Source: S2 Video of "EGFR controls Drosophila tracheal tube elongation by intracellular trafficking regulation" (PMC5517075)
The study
The authors change EGFR activity in the tracheal (respiratory) system of Drosophila embryos and examine tube length, and where proteins linked to tube growth are found and how they are trafficked inside the cells. One of these is Crumbs (Crb), a determinant of the apical membrane, the side of the cell facing the tube lumen.

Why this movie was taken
To view Crb live together with Rab4, a Rab protein associated with a short recycling route back to the plasma membrane. A living stage 14 embryo carries Crb-Cherry (knock-in allele; red) and Rab4-EYFP (tagged Rab4; green); the colour assignment is inferred from the fluorophores. No EGFR manipulation is listed. Single panel, lateral view, one confocal plane, 63x oil objective, 2.5 zoom. Images were taken continuously for two minutes; the file has 120 frames, so about 1 s per frame (inferred). No clock or scale bar is seen in the frames checked.

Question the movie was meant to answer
Where are the Crb and Rab4 signals relative to each other in these cells, and does this change over two minutes?

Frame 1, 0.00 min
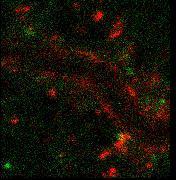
The tracheal tube is a single layer of epithelial cells wrapped around a lumen, and each cell's lumen-facing apical membrane carries the transmembrane protein Crb. From other work, Crb promotes apical membrane identity and growth, and its surface level depends on endocytosis followed by either recycling or degradation. Rab4 marks early endosomal compartments from which cargo can return quickly to the plasma membrane. At stage 14 the main tubes have formed and are soon to elongate, so how much Crb is recycled could influence tube length. With no EGFR manipulation listed, this embryo probably shows the baseline; the movie asks whether Crb enters Rab4 compartments and how stable that meeting is.

At the start, Crb occupies two pools. Two faint, roughly parallel, broken bands probably trace the apical membrane on either side of a tube lumen, while brighter, compact patches lie away from them and could be endosomes, clustered vesicles or apical membrane of small branches cut by this single plane. Rab4 is sparser, in a few spots. Most bright Crb patches lack obvious Rab4, and one strong Rab4 spot lacks Crb, but in the close-up Rab4 overlaps one end of a Crb cluster. That fits Crb in or beside a recycling endosome; the noisy signal cannot separate the two, and one frame shows no transport.

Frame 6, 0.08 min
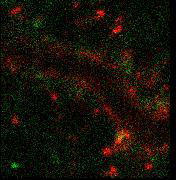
Crb and Rab4 stay together at the same compact cluster beside the tube throughout these five seconds, so their meeting is not a one-frame coincidence. The cluster changes outline, with Rab4 sometimes lying more along one flank and, by the end, overlapping Crb more fully. This fits neighbouring endosomal domains rearranging or tilting through the plane, but noise allows no claim of fusion or cargo transfer.

Elsewhere the compartments move independently. The Crb-free Rab4 spot holds still for about three seconds, then makes a short hop while the nearest Crb spot stays almost in place. Across the tube, another Rab4 spot moves about as far, but more steadily and away from the apical band, while Crb patches on that side hardly shift. Embryo drift alone cannot explain this. Pause-and-run behaviour is typical of endosomes on microtubules, so motor transport is probable for both Rab4 spots, though such short moves are weak evidence. The bands along the presumed lumen flicker but keep their course, as expected if they are apical membrane rather than mobile vesicles.

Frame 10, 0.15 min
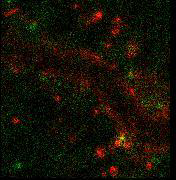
The Crb-Rab4 cluster beside the tube persists, but its contents now look more sorted. Rab4 and Crb overlap broadly for about two seconds, then a compact, Rab4-poor Crb spot stands out on one flank. By the end two Crb spots flank a small focus where the signals still overlap, so the fuller overlap noted earlier was temporary. Cargo separating into domains of one endosome could look like this, as could adjoining vesicles shifting apart or tilting through the plane; the last arrangement rests on one noisy frame.

The neighbouring Rab4-poor Crb compartment moves steadily away from the cluster, which stays almost in place. That suggests independent transport, but nothing shows that it budded from the cluster. The isolated Rab4 spot dims and creeps only slightly, probably leaving the focal plane, so its earlier hop has not become a sustained run. The presumed apical bands hold their course.

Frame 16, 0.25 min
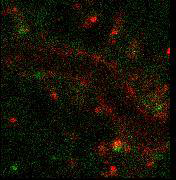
The Crb-Rab4 compartment beside the tube stays joined but reverses its internal arrangement. The two flanking Crb spots lose their separation, Rab4 becomes a focus surrounded by Crb, and over the last two seconds it shifts to the flank facing away from the tube while Crb gathers on the tube-facing side, with an overlap zone between. A multidomain endosome rotating or remodelling could do this, as could two tethered vesicles rolling past each other. The return to a compact form argues against the earlier sorting leading to separation, and Crb delivery to the apical membrane is not seen.

The neighbouring Rab4-poor Crb compartment dims and blurs while other Crb spots stay bright, so it probably leaves the plane. Many spots shift slightly the same way, suggesting tissue drift, but the Rab4 spot across the tube travels farther, mostly late, consistent with added transport. The isolated Rab4 spot remains and brightens again, so my suggestion that it was leaving focus was premature.

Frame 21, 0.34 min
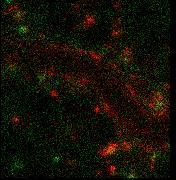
The Crb-Rab4 compartment beside the tube, which the authors' arrow now singles out, ends this interval touching or fused with its Crb-rich neighbour. For about three seconds the two stay clearly apart, Crb toward the tube and Rab4 at first a distinct focus on the far flank, then increasingly overlapping Crb. Over the last two seconds the gap closes quickly and a single elongated Crb-rich body appears. Rab4 is weaker there but has not left: its peak lies inside the Crb body, so the stronger Crb signal hides it. Endosome docking or fusion could bring Crb together this way, but so could two compartments overlapping within the optical resolution.

The Crb-rich neighbour first re-brightened in place, so its earlier dimming was probably a brief focal excursion rather than loss. Elsewhere, the isolated Rab4 spot becomes diffuse while another near it sharpens, consistent with vesicles moving through the plane. The apical bands persist, with no visible Crb delivery to them.

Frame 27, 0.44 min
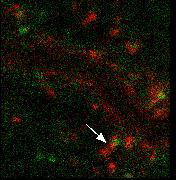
The arrowed Crb-Rab4 compartment next to the tube keeps its Rab4 while it reshapes. The Rab4 focus lies inside the Crb body and brightens again as the body alternates between compact and elongated. By the end the Rab4 focus sits at the end nearest the separate Crb patch beside it, while a Crb-rich, Rab4-poor lobe trails at the other. The single body seen at 0.34 min was therefore probably touching compartments or a stretched endosome, not a completed fusion. Sorting of Crb away from the Rab4 domain would look like this, but no carrier is seen leaving.

Away from the tube, the diffuse Rab4 spot advances toward its sharper neighbour, fastest at first, and much of the gap closes while that neighbour moves little. Motor-driven approach is probable; contact has not occurred. Rab4 also persists in the mixed Crb cluster across the tube, so the association is not unique to the arrowed site. On the apical band across the tube, one Crb focus brightens at 0.44 min, too late here to read.

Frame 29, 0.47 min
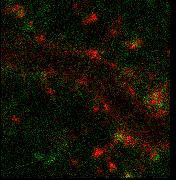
The arrowed Crb-Rab4 compartment beside the tube appears to be dividing, with Crb and Rab4 parting along its length. The Crb-rich lobe that trailed at 0.44 min first remains linked to the Rab4 focus by a narrowing Crb bridge. A second later the lobe is compact and farther away, with only faint, broken Crb signal between them. Meanwhile Rab4 stays with the other part, which now meets the neighbouring Crb patch and has some overlapping Crb. Tubulation and scission of a sorting endosome could produce this, leaving a Rab4-poor Crb carrier, and so could two tethered vesicles being pulled apart. This strengthens the sorting reading from 0.44 min, but the bridge may persist below detection and the lobe's destination is unknown.

The isolated Rab4 spots away from the tube no longer approach each other; both dim and blur with the gap little changed, so their approach has paused without contact. Across the tube, the Crb focus on the apical band brightens further while the rest of the band does not. Crb arriving there, or gathering within the membrane, would look like this.

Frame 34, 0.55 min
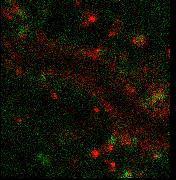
The arrowed Crb-Rab4 compartment beside the tube has not cleanly divided: Crb links it again to the departing lobe, so the break I described at 0.47 min was probably not a completed scission. The lobe retreats slightly while a Crb-rich arm extends toward it from below the Rab4 focus, and by 0.52 min a faint Crb strand nearly spans the gap. The lobe then rounds up and edges back, and the arm condenses into a separate Crb spot between it and Rab4. Meanwhile the Rab4 focus shifts toward the lobe and loses much of its Crb overlap. A tubule sorting Crb out of a Rab4 domain could do this, as could a row of tethered vesicles; the direction of cargo flow is unknown.

Away from the tube, the two isolated Rab4 spots resume their approach after 0.50 min and end touching, with little Crb. Endosome docking or fusion is plausible, but overlap below the optical resolution would look alike.

On the apical band across the tube, the Crb focus stays bright, spreads along the band, and has weak Rab4 at its edge from about 0.50 min. Crb is locally enriched at or against the apical membrane for several seconds, but whether it arrived by vesicle, gathered within the membrane or came into focus is not shown.

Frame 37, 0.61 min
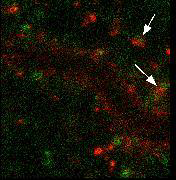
Crb and Rab4 separate inside two further compartments, both now arrowed, so the shifting contact followed beside the tube is not peculiar to that site. In the mixed cluster across the tube, Crb first flanks a broad overlap zone. The body then flattens, and by 0.61 min Crb dominates, with faint Rab4 along one edge. In the compartment farther along the tube, strong overlap gives way after 0.57 min to a Crb focus with Rab4 mostly around it. Other Rab4 spots stay bright, so general Rab4 dimming is unlikely. Cargo sorting between endosomal domains is plausible, as is rotation or overlapping vesicles moving apart.

At the originally followed cluster, the Crb lobe moves back and joins the intermediate Crb spot by a narrow bridge, while Rab4 shifts away from it toward the neighbouring Crb patch. This again argues against completed scission. The isolated Rab4 body lengthens into two weak foci, so docking now seems likelier than the fusion suggested at 0.55 min.

On the apical band across the tube, the opposite happens: the bright Crb focus weakens while Rab4 strengthens and overlaps it at 0.61 min. An endosome taking up or delivering Crb there would fit, as would one passing through the plane.

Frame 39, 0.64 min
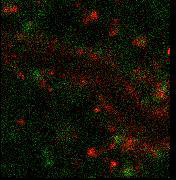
Crb and Rab4 come back into fuller overlap at the two compartments marked at 0.61 min, so the separation there was partial and short-lived. Across the tube, Crb first tightens into a compact focus with Rab4 on one flank; a second later the body is wedge-shaped, with a Crb-rich tip and a broad mixed end. Rab4 was therefore not lost from it. Farther along the tube, Rab4 stays on one side of the Crb focus, but their overlap zone grows brighter. Domains remodelling or rotating within one endosome could do this, as could tethered vesicles shifting through the plane.

Beside the tube, the Crb lobe reverses again and moves away from the nearly stationary intermediate spot, faster in the second step, with a faint Crb strand across the widened gap. This repeated back-and-forth favours an elastic tether or tubule over a released carrier, though noise could mimic the strand. The isolated Rab4 foci move slightly apart again, consistent with brief docking without fusion.

On the apical band, the Crb focus falls back to its earlier level within a second while Rab4 stays, then weakens. Crb uptake into a Rab4 endosome or spreading of Crb along the membrane could do this; so could a compartment leaving the plane.

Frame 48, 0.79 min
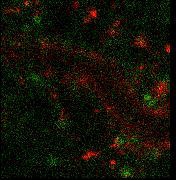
Rab4 and Crb part more completely in the compartment farther along the tube than in the brief separation at 0.61 min. From about 0.67 min a Rab4-rich body strengthens on the side facing the apical band; by 0.77 min it is distinct, and it ends as two adjoining foci with little Crb, leaving a Crb-rich mass behind. Rab4 membrane splitting from Crb cargo could do this, but faint Rab4 already lay there, so a separate endosome may simply have entered the plane.

Rab4 compartments also part from each other. The two isolated foci separate until one fades at about 0.69 min, so their contact was transient, and across the tube a Rab4 spot brightens, stretches and shows two foci by 0.79 min, as in endosome fission or two overlapping vesicles separating.

Beside the tube, the Crb lobe sends an arm toward the Rab4 compartment, longest at 0.74 min, then loses contact and stays elongated. This still fits an intermittent tubule or tether; release remains unproven. Rab4 keeps some Crb on its flank.

After 0.69 min a faint mixed compartment moves steadily toward the tube, Crb leading and Rab4 trailing by the end. Motor-driven transport toward the apical side is probable, but it has not reached the band.

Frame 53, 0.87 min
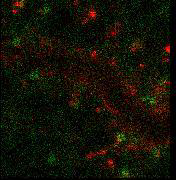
The mixed Crb-Rab4 compartment noted at 0.79 min keeps travelling toward the tube as one unit, which strengthens the case for directed, probably microtubule-based transport. Crb leads at first. Rab4 then closes the gap and swings around until it lies mostly alongside Crb, so the two are probably domains of one turning endosome or tightly tethered vesicles. The compartment still stops short of the apical band, so delivery is not shown.

Beside the tube, the Crb lobe alternates between single and double foci, then stretches into a thin line toward the Rab4 compartment, with faint Crb nearly bridging the gap at 0.87 min. This again favours a flexible tubule or tether over a released carrier. Farther along the tube, the Rab4 body remains apart from a now dimmer Crb mass, making that separation longer-lived than earlier ones.

Across the tube, the two Rab4 foci that parted at 0.79 min run in opposite directions, which drift cannot explain. One reaches the outer edge of the apical band by 0.87 min with little Crb, so a Rab4 endosome can approach the apical side without obvious Crb cargo. A Crb focus sharpens again at the earlier bright site on the band only in the last frame, too briefly to call delivery.

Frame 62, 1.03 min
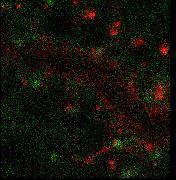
The Crb lobe beside the tube becomes tethered to its Rab4 compartment by a Crb strand, the strongest evidence so far for a tubule. The strand first spans the gap at 0.89-0.92 min, ending in Crb just beside the Rab4 focus. It looks thin and beaded at 0.94-0.96 min, then bridges a longer gap at 0.97 and 1.03 min, faintly in between, with the lobe at one end and the Rab4 focus at the other. A recycling tubule extending from a sorting endosome fits better than free vesicles, and it would hold Crb largely outside the Rab4 domain. A row of vesicles remains possible, and cargo direction is unknown.

The mixed compartment runs on until about 0.91 min, when it meets a diffuse mixed zone just outside the apical band. It stalls there, then backs away, mostly after 0.99 min, so its run did not end in visible delivery. Farther along the tube, Rab4 dims but stays beside a Crb mass that brightens again, so its earlier dimming was not lasting Crb loss.

Across the tube, the Crb focus on the apical band weakens by 0.97 min as Rab4 appears beside it, and the two overlap by 1.03 min. This repeats the earlier order at that site, Crb first and Rab4 later; an endosome arriving at the membrane or entering the plane would look alike.

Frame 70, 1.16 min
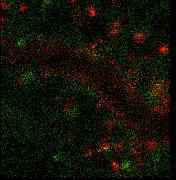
The Crb strand beside the tube does not hold: it thins and breaks into fragments within about two seconds, and Crb then gathers against the Rab4 focus, overlapping it strongly by 1.09 min while the distal lobe sits apart. Retraction of a recycling tubule into its endosome would look like this. The long-followed Rab4 focus then fades to roughly half strength, so the compartment loses Rab4 membrane or leaves the plane. The Crb strand re-forms by 1.14 min, and at 1.16 min it has contracted into a bright body shifted toward the lobe, with only weak Rab4 along its flank. So the tubule noted at 1.03 min is probably a dynamic extension, though vesicles tilting through the plane remain possible, and no carrier is clearly released.

Just beyond it, a Rab4 spot closes on a Crb compartment and sits directly beside it, with little overlap, so this is contact rather than fusion. Farther along the tube, Rab4 and Crb separate at 1.11 min, then partly mix again, making that sorting reversible too.

On the apical band, Rab4 overlap fades quickly and a Crb focus with weak mixed signal appears only in the last two frames, so delivery stays unproven.

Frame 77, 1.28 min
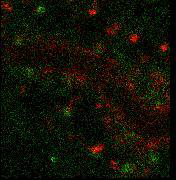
The Crb-rich body beside the tube and its long-followed distal lobe coalesce into one compact compartment. At 1.18 min they are still distinct; within a second they meet in a bent, V-shaped figure, brightest at the junction by 1.21 min. From 1.24 min they form a single bright Crb body that holds through 1.28 min. This outlasts the one-frame merger at 0.34 min, so tubule retraction into its endosome, or fusion, is now more plausible, though tightly packed vesicles would look alike. Rab4 is only a weak rim or partial overlap here, so Crb has become concentrated where little Rab4 is detected. A faint mixed strand toward the tube at 1.26 min does not last.

The mixed compartment that earlier approached the tube barely moves, but Crb and Rab4 overlap strongly by 1.26 min. Crb then extends as an arm toward the tube, leaving Rab4 behind, possibly renewed sorting. The neighbouring Crb-Rab4 pair remains side by side without merging, consistent with tethering. On the apical band across the tube, Rab4 strengthens again at the earlier site from about 1.24 min and forms a mixed focus with Crb, so a Rab4 compartment probably rests near the membrane; transfer is not shown.

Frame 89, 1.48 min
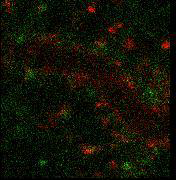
The mixed Crb-Rab4 compartment that earlier approached the tube reverses its layout, so the renewed sorting suggested at 1.28 min did not send Crb toward the lumen. Its tube-facing Crb arm is still present at 1.31 min, then shortens until Crb and Rab4 lie side by side by 1.38 min. Within about two seconds Crb extends the other way as a beaded strand, and by 1.48 min this longer strand points away from the tube while weak Rab4 stays at the tube-facing end. A tubule retracting and regrowing along another microtubule would look like this. The strand reaches toward where faint Crb already lay, so vesicles lining up remain possible.

Beside the tube, the merged Crb body moves away from the nearby Crb-Rab4 pair, which barely moves. It lengthens near 1.41 min but stays a single main body, supporting a lasting merger, and some Rab4 overlap returns. The isolated Rab4 spot shifts the same way, but mostly after the body has stopped, so shared drift is an unlikely cause.

The mixed Crb-Rab4 focus on the apical band across the tube persists through this interval. Such a long stay fits a compartment docked at or just under the membrane better than one passing by, though Crb does not build up there.

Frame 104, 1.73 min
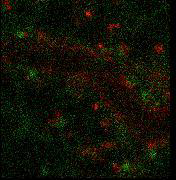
The Crb body beside the tube stretches and comes apart, so the lasting merger I supported at 1.48 min was reversible. It is compact at 1.51 min, elongates toward the tube by 1.56 min, and resolves into separate foci by 1.61 min. By 1.73 min a Crb-rich bar lies nearer the tube, while a dimmer remainder behind it has some Rab4 overlap. A sorting tubule extending and pinching could do this, as could clustered vesicles dispersing; a thin link may remain.

The mixed compartment withdraws its beaded Crb strand, becomes faint and overlapping by 1.65 min, then separates again into Crb and Rab4 domains, slightly farther from the tube. Its sorting is therefore still cycling without visible delivery.

Farther along the tube, a compact Rab4 body carries overlapping Crb near 1.58-1.60 min, then stays bright as Crb there drops to about half by 1.65 min. Cargo leaving a Rab4 endosome would fit, as would a Crb compartment leaving the plane. Across the tube, a Rab4 focus appears against the apical Crb band from about 1.61 min, peaks near 1.68 min and weakens. An endosome touching the membrane or passing through the plane fits equally. The neighbouring Crb-Rab4 pair draws slightly closer without merging.

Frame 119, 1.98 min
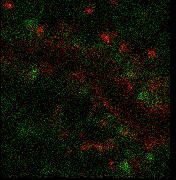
The Crb body beside the tube reassembles instead of dispersing, so the separation at 1.73 min was again not a release. Its tube-side bar and dimmer remainder form a bent chain of foci by 1.82 min, then straighten into a nearly continuous Crb strand by 1.95 min, with slight Rab4 overlap near its middle. A sorting tubule re-extending could do this, as could tethered vesicles lining up.

The mixed compartment that once approached the tube tightens into a Rab4-rich spot with weaker Crb and moves a little toward the tube until about 1.88 min. Its Rab4 then spreads and fades within about two seconds, while a Crb streak pointing toward the tube remains. Loss of focus alone does not easily explain this; Rab4 leaving the membrane, or a Rab4 vesicle parting from a Crb tubule, would fit. The neighbouring Crb-Rab4 pair stays side by side but slightly farther apart, arguing against fusion.

Across the tube, two Crb foci converge and join or overlap as one brighter body after 1.90 min, with only weak Rab4 nearby, so Crb compartments also meet away from strong Rab4 signal. From about 1.87 min a Rab4 focus with some Crb again sits against the apical band.

Over two minutes, Crb and Rab4 repeatedly meet and part, with overlap usually partial. This suits transit through recycling endosomes, but Crb delivery to the apical membrane was never clearly seen.

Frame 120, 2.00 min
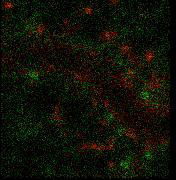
Little reorganises in this last second, and most Crb and Rab4 compartments keep their places. The Crb strand beside the tube holds as one long, nearly straight body, but the slight Rab4 overlap near its middle is no longer obvious. This fits an extended, Rab4-poor tubule or a row of tethered Crb vesicles, with strong Rab4 still in separate nearby compartments.

Across the tube, the Crb body that formed after 1.90 min becomes flatter and dimmer without clearly splitting, so remodelling or a small focal shift is likelier than separation. Close to the apical band, a weak Rab4 focus now carries more Crb signal, but one noisy frame cannot tell cargo entry from chance overlap.

The recording therefore ends with Crb still mostly outside the strongest Rab4 spots. Their meetings are partial and changeable, consistent with passage through Rab4 endosomes, but the movie does not establish recycling of Crb to the apical membrane.

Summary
Tracheal cells keep Crb in the apical membrane around the tube lumen and in compartments inside the cell. From other work, tracheal Crb accumulation depends on recycling (PMC6283610), and Rab4 marks fast recycling from early endosomes (PMC10323252). Here faint bands, probably apical membrane, kept their course for two minutes while compact Crb and Rab4 compartments shifted and remodelled within seconds. Beside the tube, Crb and Rab4 were in contact from 0.00 min. Crb then stretched away from Rab4 (0.44-0.47 min), formed a strand (0.89-1.03 min) and gathered back against Rab4 (1.09 min), after which the Rab4 focus faded. The Crb coalesced with its distal lobe (1.24-1.28 min), came apart (1.61-1.73 min) and ended as a long strand (1.95-2.00 min). Other compartments also met and parted (0.61-0.79 min). One mixed compartment approached the apical band (0.69-0.91 min), then backed away. At one site on the band, Crb brightened (0.44-0.59 min) and Rab4 overlapped it as it faded (0.61-0.62 min). This suits cargo sorting in dynamic endosomes, although clustered vesicles moving through one plane could look similar. No Crb transfer into the apical membrane was clearly seen.

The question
The movie answers the question partly. Crb and Rab4 overlap in part at several compartments, and more often than chance: about one bright Crb peak in seven sits on bright Rab4, against about one in forty at displaced positions. The fraction depends on the threshold, and the same compartments are counted repeatedly. Most Crb, including most of the apical bands, lacks obvious Rab4, and some Rab4 spots lack Crb. The relation changes within seconds: Rab4 sits at one end of a Crb cluster at 0.44 min, the two overlap in compartments across and farther along the tube at 0.64 min, and at 1.28 min one Crb body carries little Rab4 while a neighbouring pair lies side by side. At 2.00 min the strongest Rab4 spots are mostly separate from Crb. Crb signal falls by about a quarter over the movie while Rab4 does not, probably from bleaching, so late Crb may be missed. Noise, optical resolution and the single plane prevent proof of shared membrane, cargo transfer or recycling to the surface.

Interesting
1. Crb strands repeatedly extend and retract beside Rab4 (0.89-1.28 and 1.82-2.00 min). They could be sorting tubules that often fail to release a carrier, or vesicles in kiss-and-run contact with a sorting endosome, as described in C. elegans and mammalian cells (PMC9359993). Confidence is moderate for the repeated shape change, low for tubules. Fast super-resolution volumes with a membrane or retromer marker, and retromer loss, would test this.

2. A mixed compartment moves toward the tube as a unit, stalls just outside the apical band and retreats (0.69-1.06 min). Later its Rab4 fades while a Crb streak remains (1.90-2.00 min). Opposing motors or a failure to dock could explain the retreat. Confidence is moderate for the directed movement, low for the cause. Imaging labelled microtubules, with acute depolymerisation or motor inhibition, would test it.

3. One apical-band site shows Crb first and Rab4 later twice (0.44-0.62 and 0.87-1.03 min), then holds a mixed focus (about 1.26-1.58 min). It could be a local site of Crb uptake or return. Confidence is moderate for the order, low for the meaning. A pH-sensitive tag on extracellular Crb, with Rab4 and a clathrin or exocyst marker, would separate uptake from delivery.

4. Many Crb compartments have little detectable Rab4, and two of them converge after 1.90 min. Crb may also use other endosomal routes. Confidence is moderate for the low Rab4 signal, since weak Rab4 could be missed, and low for fusion. Crb imaging with Rab5, Rab7 or Rab11, plus photoconvertible Crb to follow its fate, would test this.

